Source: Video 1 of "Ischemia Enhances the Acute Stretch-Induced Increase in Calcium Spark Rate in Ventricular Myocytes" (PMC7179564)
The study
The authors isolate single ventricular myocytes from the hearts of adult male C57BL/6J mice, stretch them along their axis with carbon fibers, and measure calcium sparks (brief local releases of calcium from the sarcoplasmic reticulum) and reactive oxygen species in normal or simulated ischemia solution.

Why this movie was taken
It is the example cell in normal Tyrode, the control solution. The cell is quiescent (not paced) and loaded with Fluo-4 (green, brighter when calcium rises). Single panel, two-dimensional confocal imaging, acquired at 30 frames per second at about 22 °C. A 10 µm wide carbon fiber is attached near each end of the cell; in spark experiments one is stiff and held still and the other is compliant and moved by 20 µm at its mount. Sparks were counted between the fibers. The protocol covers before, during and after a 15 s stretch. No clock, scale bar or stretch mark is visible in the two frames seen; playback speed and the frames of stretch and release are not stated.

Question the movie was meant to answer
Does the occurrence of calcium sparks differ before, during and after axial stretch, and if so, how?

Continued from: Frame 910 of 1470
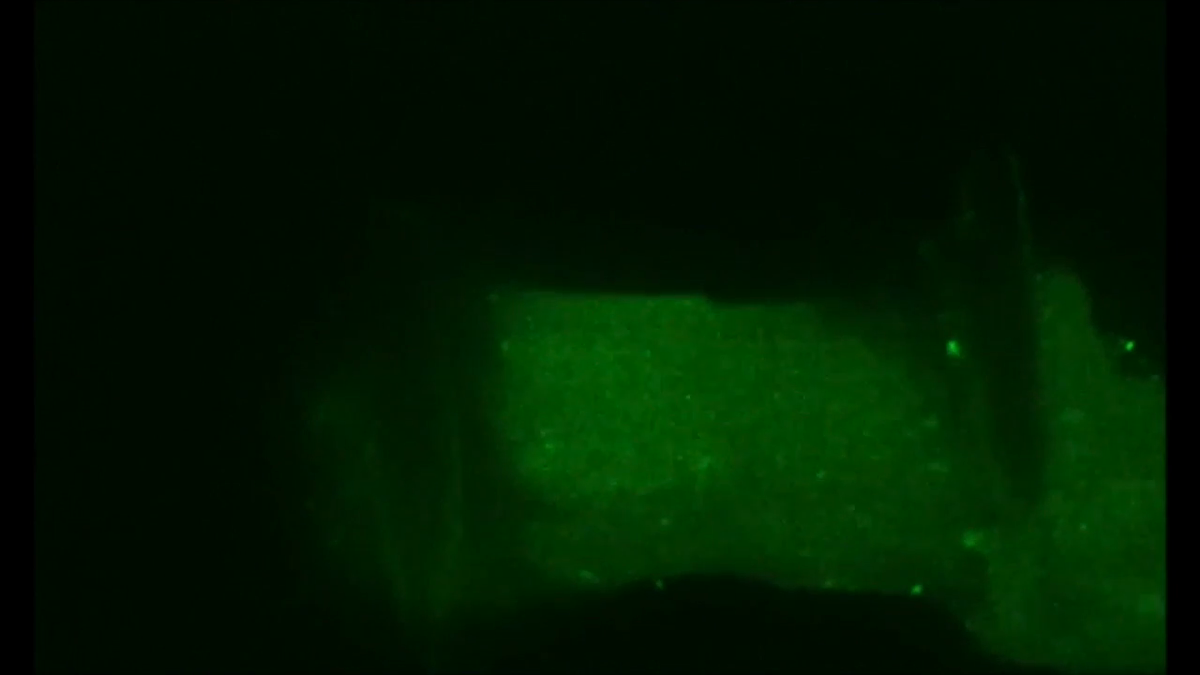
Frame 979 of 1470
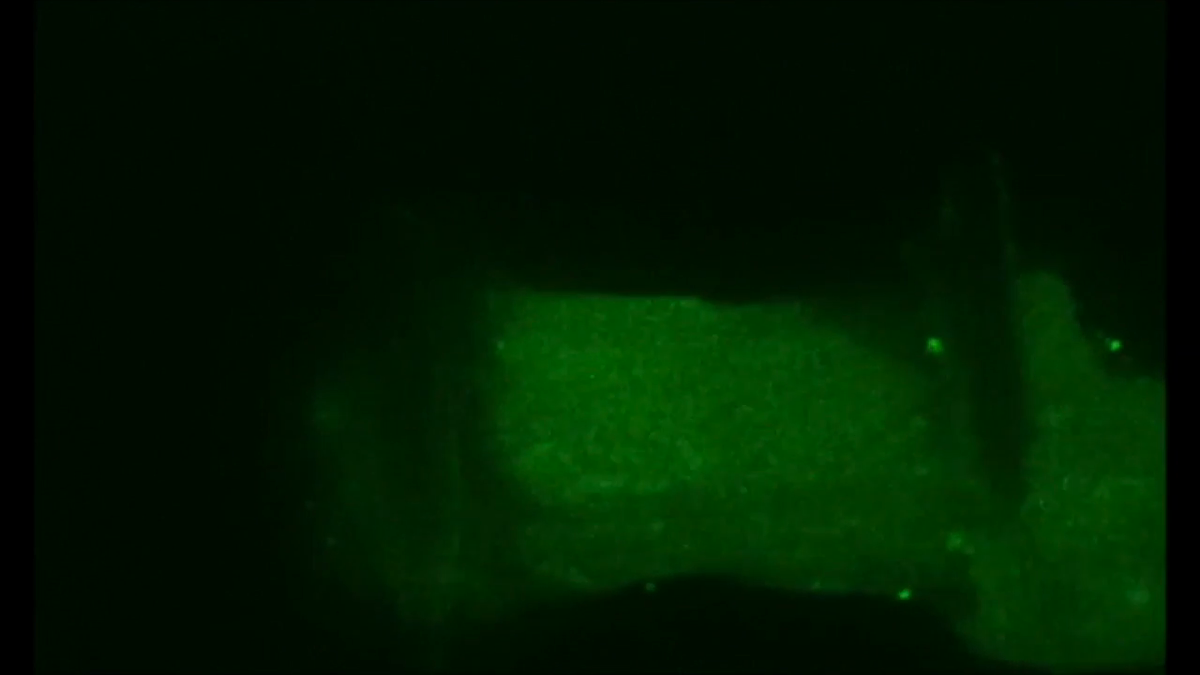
The hold ends here and the myocyte is probably being released. The cell is almost motionless through frame 976. By 979 the pulled fiber and its attached puncta have moved back toward the other fiber, shortening the segment between them by about 3-4% in the upper half but only about 2% along the lower margin. About 460 frames have passed since the pull began, close to 15 s at 30 frames per second, which fits the protocol and real-time playback. Titin and other elastic elements are presumably recoiling as tension falls; a partial slip at an attachment would look similar. Passive recoil is likelier than contraction, because Fluo-4 shows no wave or abrupt global rise.

Before the recoil, RyR2 clusters were still sparking in the stretched cell. A weak patch brightens near the upper margin between the fibers at 922 and is gone soon after. In the lobe, a patch flashes near its lower edge at 913, and the site near the visible end fires again at 919 and 949. Their quick rise and decay mark them as local release rather than fixed structures. The persistent small spot between the fibers is lost only as the cell moves, probably through focus or blur.

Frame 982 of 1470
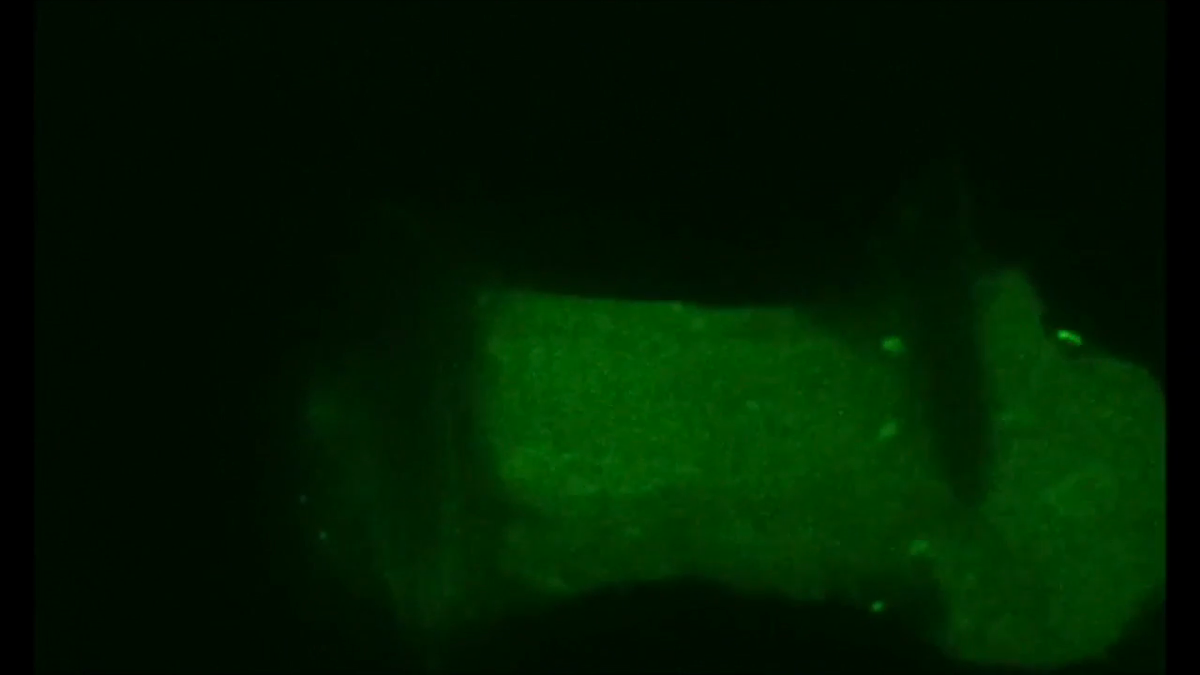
The myocyte is being released, which settles the doubt at frame 979. The pulled fiber, the puncta beside it and the lobe beyond return together, so the cell keeps its grip and attachment slip is unlikely. The segment between the fibers shortens by about another 7%, nearly all by frame 981, making roughly 10% since recoil began. The opposite end shifts slightly the other way, as expected when tension on the other fiber falls.

Sarcomeres are shortening, probably through titin's elastic recoil, while the load on microtubules and RyR2 eases. The cell widens by about 5% near the pulled fiber, reversing the earlier narrowing as volume conservation predicts.

Fluo-4 shows no wave or global rise, so this is not calcium-driven contraction. A spot inside the pulled fiber brightens, but a faint one was already there at 979 and travelled with the cell. It is probably a fixed structure coming into focus, though a spark there cannot be excluded.

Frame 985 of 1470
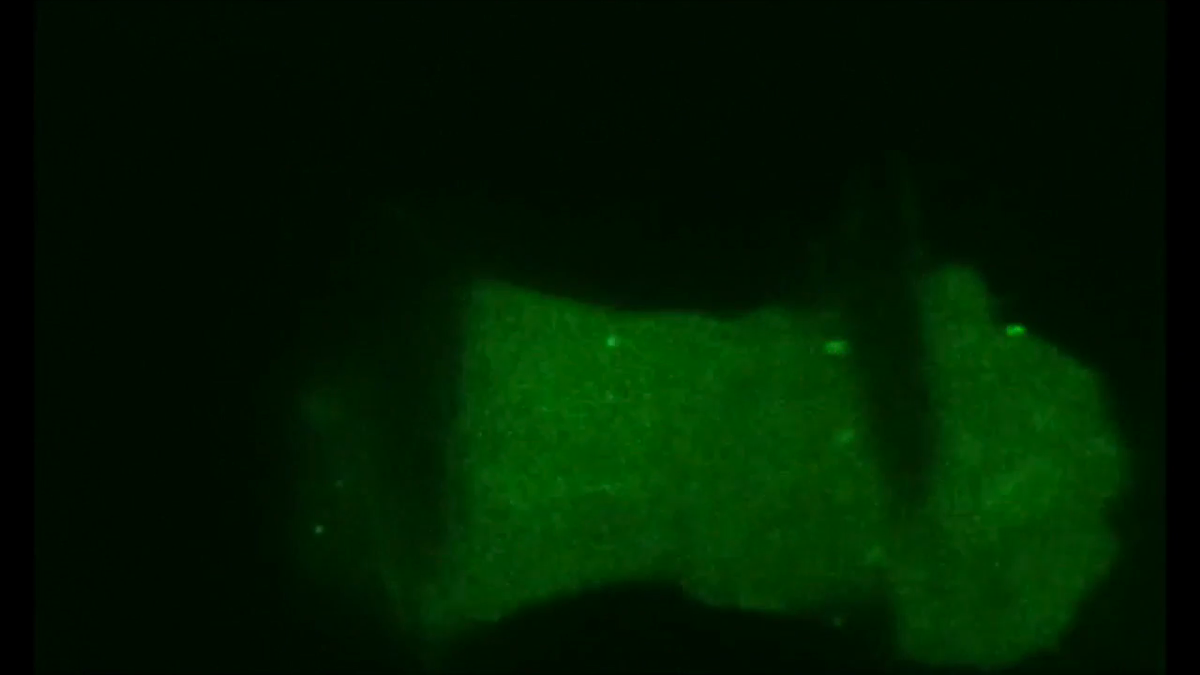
The myocyte recoils further, shortening between the fibers by about another 8-11%, essentially all by frame 984. With the earlier recoil, this reverses most of the roughly 20% stretch. The upper margin, nearly straight before, now curves inward, and both margins become uneven, as expected when a taut cell goes slack. Tension on titin and microtubules has presumably fallen sharply, easing any strain passed to t-tubules and RyR2.

Fluo-4 still shows no wave or global rise, so the rapid unloading does not trigger cell-wide release. The spot that brightened beside the pulled fiber at frame 982 dims again, along with a margin punctum, which favors a focus change over a spark.

A compact bright spot now appears near the upper margin, in the half toward the other fiber, with no clear counterpart at 982. It could be a spark in the counted region, or the fixed spot seen near this edge before stretch, returning to focus. Whether it persists should decide.

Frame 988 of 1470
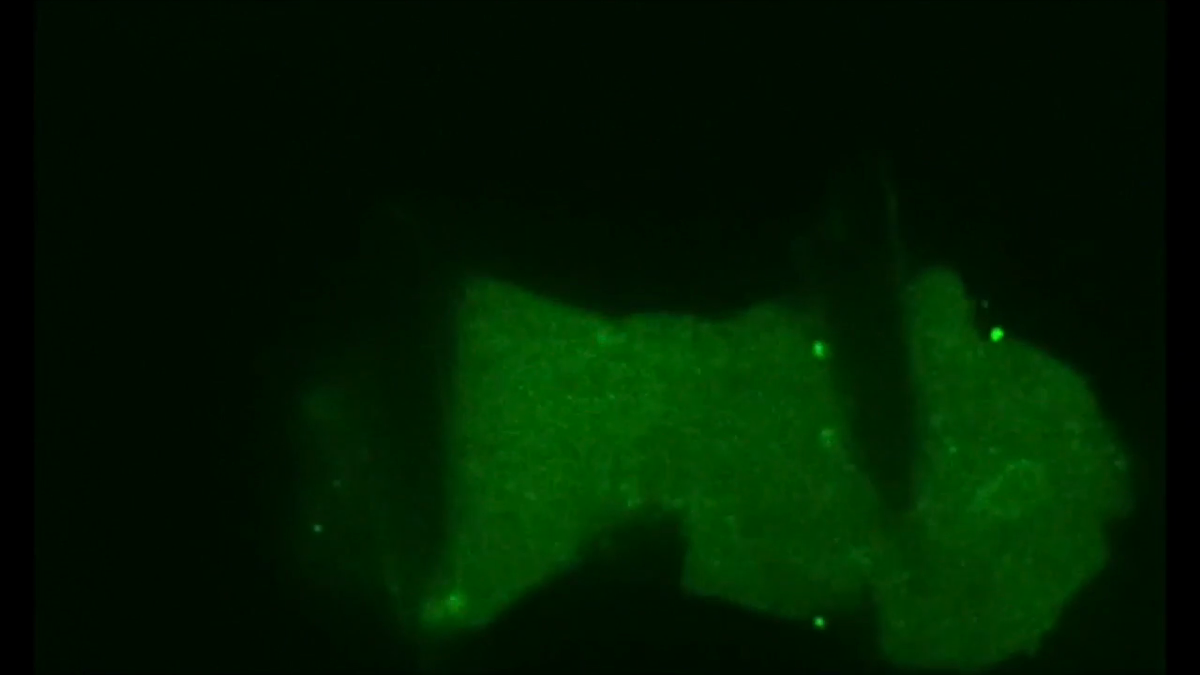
The release is nearly finished: the myocyte shortens between the fibers by only about another 3%, essentially all by frame 987, which brings it close to its length before the pull. As tension on titin fades, the slack cell appears to buckle or tilt. Its lower margin gains a deep, step-edged notch mid-segment, and the area in focus between the fibers falls by about 6%, yet a shortening cell of constant volume should widen. Part of that edge has therefore probably left the focal plane, exposing a step in the cell's thickness or outline; torn cytoplasm is unlikely without a large calcium surge.

At the lower corner beside the other fiber, Fluo-4 nearly doubles between frames 985 and 988. The corner is also coming back into view, so refocusing contributes, but the soft halo could be a local RyR2 release as the load comes off. There is no wave. Puncta at the margins sharpen and an oval outline, perhaps a nucleus, emerges in the lobe, both consistent with refocusing. The compact spot from frame 985 fades to a diffuse patch at the same site; the simultaneous focus shift, and the fixed spot seen there before stretch, make a defocused structure likelier than a spark.

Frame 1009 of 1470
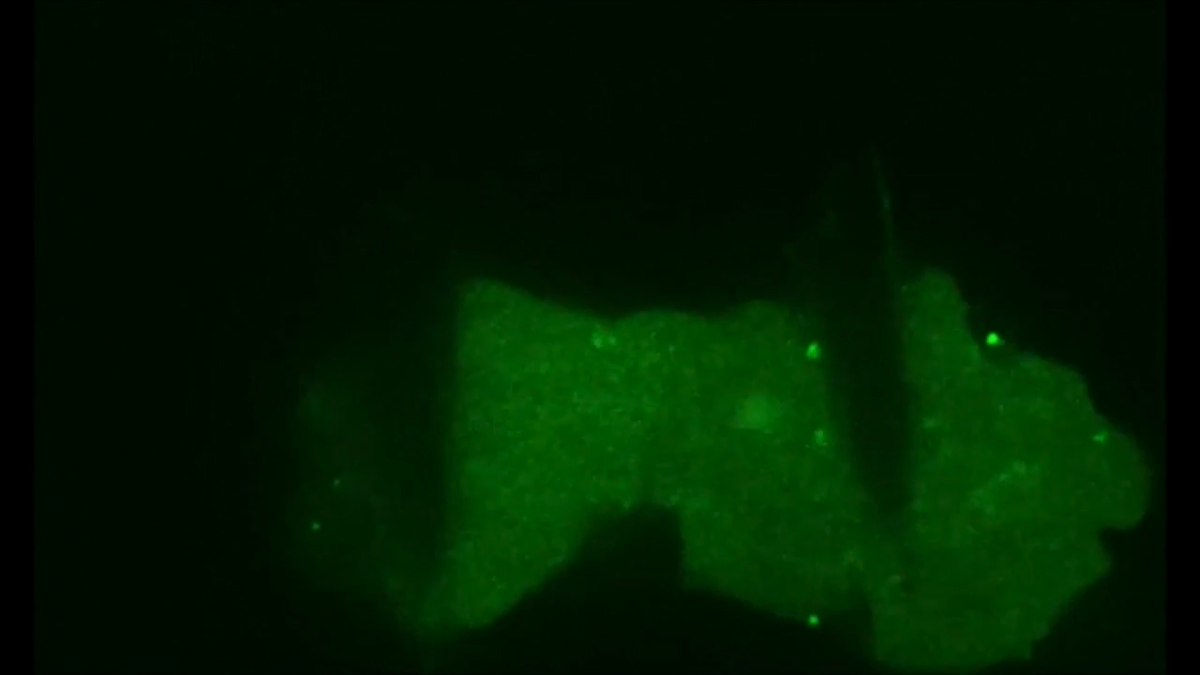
The myocyte is unloaded and settling, and an RyR2 release site opens between the fibers. A soft, round Fluo-4 patch, absent at frame 1006, raises the local signal by about 30% at 1009 in the half nearer the formerly pulled fiber. It lies at the same place relative to the puncta beside the fiber as the weaker flashes at 301, 328 and 508, so one site has probably fired again rather than a new one appearing. Judged against the fiber, it is about 5 µm across, wider than a typical spark, so adjacent clusters may have opened or calcium may have diffused or lie out of focus. Its decay is still unseen. At the corner beside the other fiber, the bright patch of 988 falls back steeply over about 0.2 s, as a local release would, though the corner is still refocusing.

The segment shortens only another 1-2%, mostly by 999, probably as residual viscoelastic strain relaxes. The lobe's outline shifts while its oval structure persists, suggesting a nucleus in a tilting or refocusing cell. The spot near the upper margin sharpens again, supporting a fixed structure. There is no wave, and the notch persists without a cell-wide calcium surge, which argues against tearing.

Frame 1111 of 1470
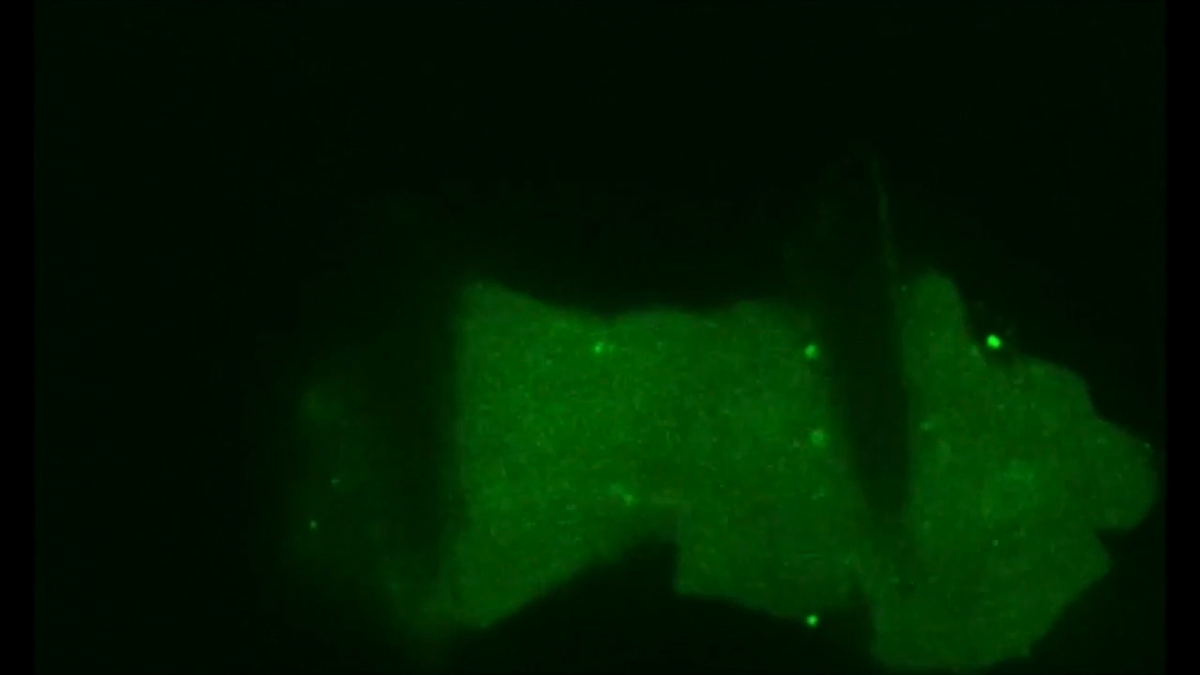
The myocyte rests unloaded and sparks repeatedly. The patch of frame 1009 drops to about a third of its peak within 0.1 s and is lost in about 0.3 s, as calcium diffuses, binds buffers and is taken up by SERCA; this confirms it as an RyR2 release. The same site fires again at 1036, and more weakly at 1081 and 1108, so it recovers between openings about one to one and a half seconds apart. Other sparks appear near the upper and lower margins at 1015. In the lobe, outside the counted region, a patch at 1057 raises Fluo-4 by about 40% and decays as quickly. A site that fires several times can raise the spark count without more sites becoming active.

The fibers hold their spacing to within about 1%, so viscoelastic recovery of length is nearly complete, yet the cell still settles in shape or depth. The notch becomes shallower by about a third, and a pair of spots above it sharpens by about frame 1060 and then persists. Cytoplasm is probably returning to the focal plane as the slack cell flattens, which further argues against tearing. The pair's persistence favors dye-filled structures over sparks. No wave appears, so release remains local after unloading.

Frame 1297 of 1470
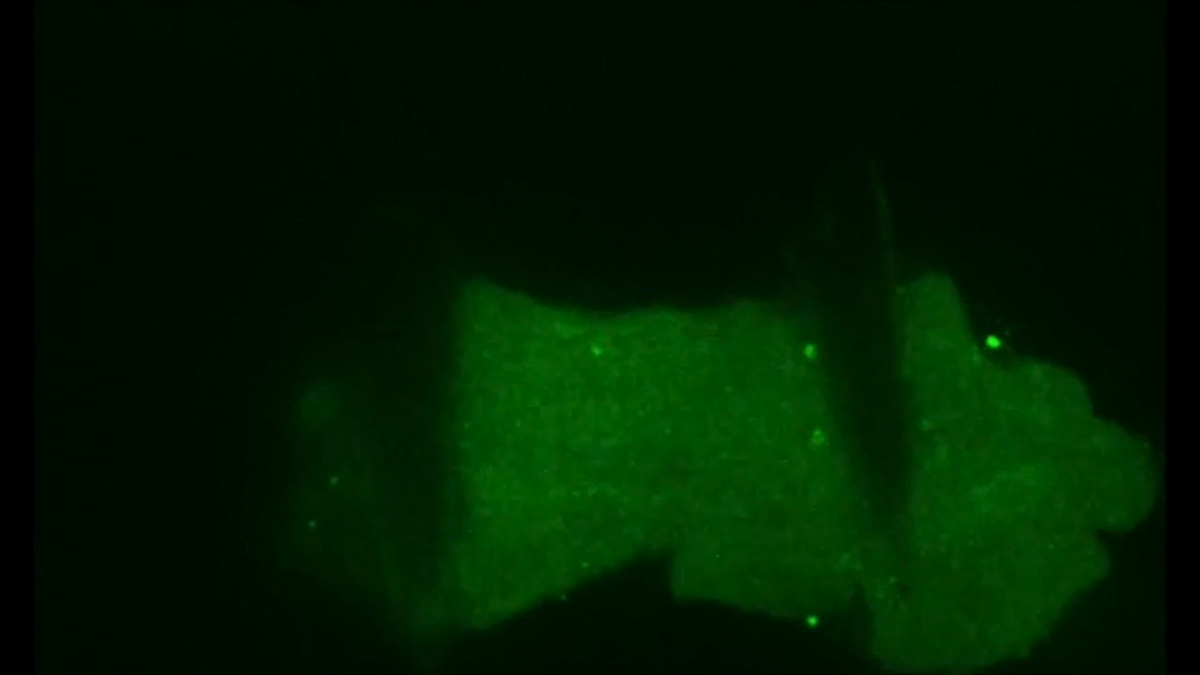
The unloaded myocyte produces the strongest spark seen between the fibers. At frame 1171 a soft Fluo-4 patch beside the notch's step, absent at 1168, raises the local signal by about 65%; it falls to less than half within 0.1 s and is nearly gone after half a second. That fast rise and smooth decay, at a site quiet before and after, mark an RyR2 release rather than refocusing. Its size suggests that several neighbouring clusters opened together or that the site lay well in focus. The site nearer the formerly pulled fiber that fired at 1009 also keeps flashing weakly, for example at 1132, 1156, 1216 and 1246, so release recurs there every second or so without spreading.

The cell keeps its length, with fiber spacing unchanged, while it still slowly changes shape or depth. The notch becomes shallower again, and the area in focus between the fibers regains its value before stretch, as expected if cytoplasm returns to the focal plane. The pair of spots above the notch becomes part of a faint streak by about frame 1173, which fades by 1297. Such slow change does not fit sparks; it is perhaps a membrane fold or a row of dye-filled mitochondria passing through focus. No wave develops.

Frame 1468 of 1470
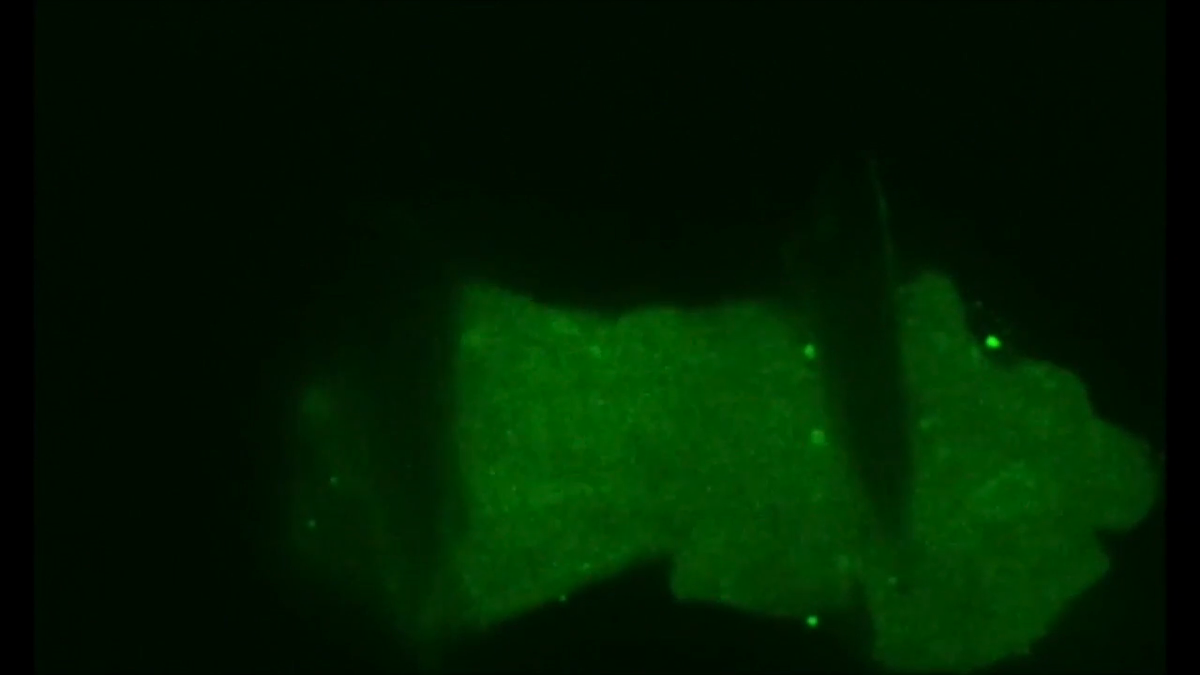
The myocyte ends the recording unpaced and unloaded, still sparking locally. At frame 1324 the repeatedly active site near the formerly pulled fiber flashes again, rising by about 20% and fading over a few tenths of a second, and it fires once more at 1426. By the fiber it is roughly 3-4 µm across at its peak and spreads as it fades, as diffusing calcium would. A broad patch under the upper margin at 1354 rises within 0.1 s and is largely gone 0.1-0.2 s later, so it too is probably RyR2 release. The strongest event of the interval lies in the lobe at 1333, outside the counted region, where Fluo-4 rises by about 55% and decays within half a second.

Fiber spacing and the notch hold nearly steady, so length recovery is complete. Across the recording the whole cell brightens slowly by roughly a fifth, the lobe included; a creeping resting calcium, continuing dye conversion or focus could explain that, and it does not step with stretch or release.

No wave accompanied stretch, hold or release. Sparks occurred in all three phases. They were more numerous after release, but much of the excess came from the one repeating site, so a single cell cannot show that stretch changed the rate.

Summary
In a resting ventricular myocyte, SERCA holds calcium in the SR, and RyR2 clusters occasionally open to give local sparks. Axial stretch loads titin and microtubules, which in other work activates NOX2 and raises RyR2 opening (PMC7432954). The cell is unstretched until about frame 517 (17 s). It then lengthens between the fibers by roughly 20% by frame 538 (18 s), more in the upper half than along the lower margin. Through about frame 976 (33 s) it creeps another 1-3% at a falling rate, as a viscoelastic cell should. By frames 979-988 (33 s) it recoils close to its starting length, slackens, and shows a notch at its lower margin that later becomes much shallower. The hold lasts about 15 s at 30 frames per second.

Sparks occur before, during and after stretch. They rise within 0.1 s and decay over a few tenths of a second; the strongest between the fibers are at frames 496, 766, 1009 and 1171. None spreads into a wave. The whole cell brightens slowly by roughly a fifth over the movie, with no step at stretch or release; resting calcium, dye conversion or focus could cause this.

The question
Partly answered for this one cell. Counting clear sparks between the fibers in every third frame gives 13 in 17 s before the pull, 11 in 14 s during the hold and 24 in 16 s after release, or about 0.8, 0.8 and 1.5 per second. The stretch therefore produced no obvious rise while it was held, and counts were higher afterwards. Most of the later excess comes from one site near the pulled fiber, which already fired before stretch. Without it the counts are 10, 11 and 14 (about 0.6, 0.8 and 0.9 per second), a difference too small to interpret in a single cell. Stretch also changed the focal plane, so sites may have left or entered view, sparks during the pull and recoil could not be counted, and brief or weak ones were missed. Many cells are needed. Other work reports more sparks on stretch (PMC7432954) and models about a twofold rise (PMC8152234); this cell does not show a rise that large during the hold.

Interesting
1. Some release sites fire repeatedly. The site near the pulled fiber flashes at about 301, 328 and 508 and at least nine times after release, and lobe sites do the same, one about every 2 s during the hold. I am confident of the recurrence, less of why it increases after release: lasting RyR2 sensitization, a fuller SR or better focus are all possible. Repeating the recording at several depths, with and without a NOX2 inhibitor, would separate these.

2. Strain is uneven. By frame 526 the upper half near the pulled fiber has lengthened clearly more than the lower margin, so RyR2 clusters may carry different loads. Mapping sarcomere length with a t-tubule dye alongside sparks would test whether they follow local strain.

3. Shape recovers more slowly than length. Fiber spacing returns within about a second of the start of recoil, whereas the notch loses over half its depth across the next 10 s and the area in focus regains its starting value. Buckling or tilting out of focus, then flattening, is likeliest; local damage is less likely without a calcium surge. Z-stacks with a membrane dye would decide.

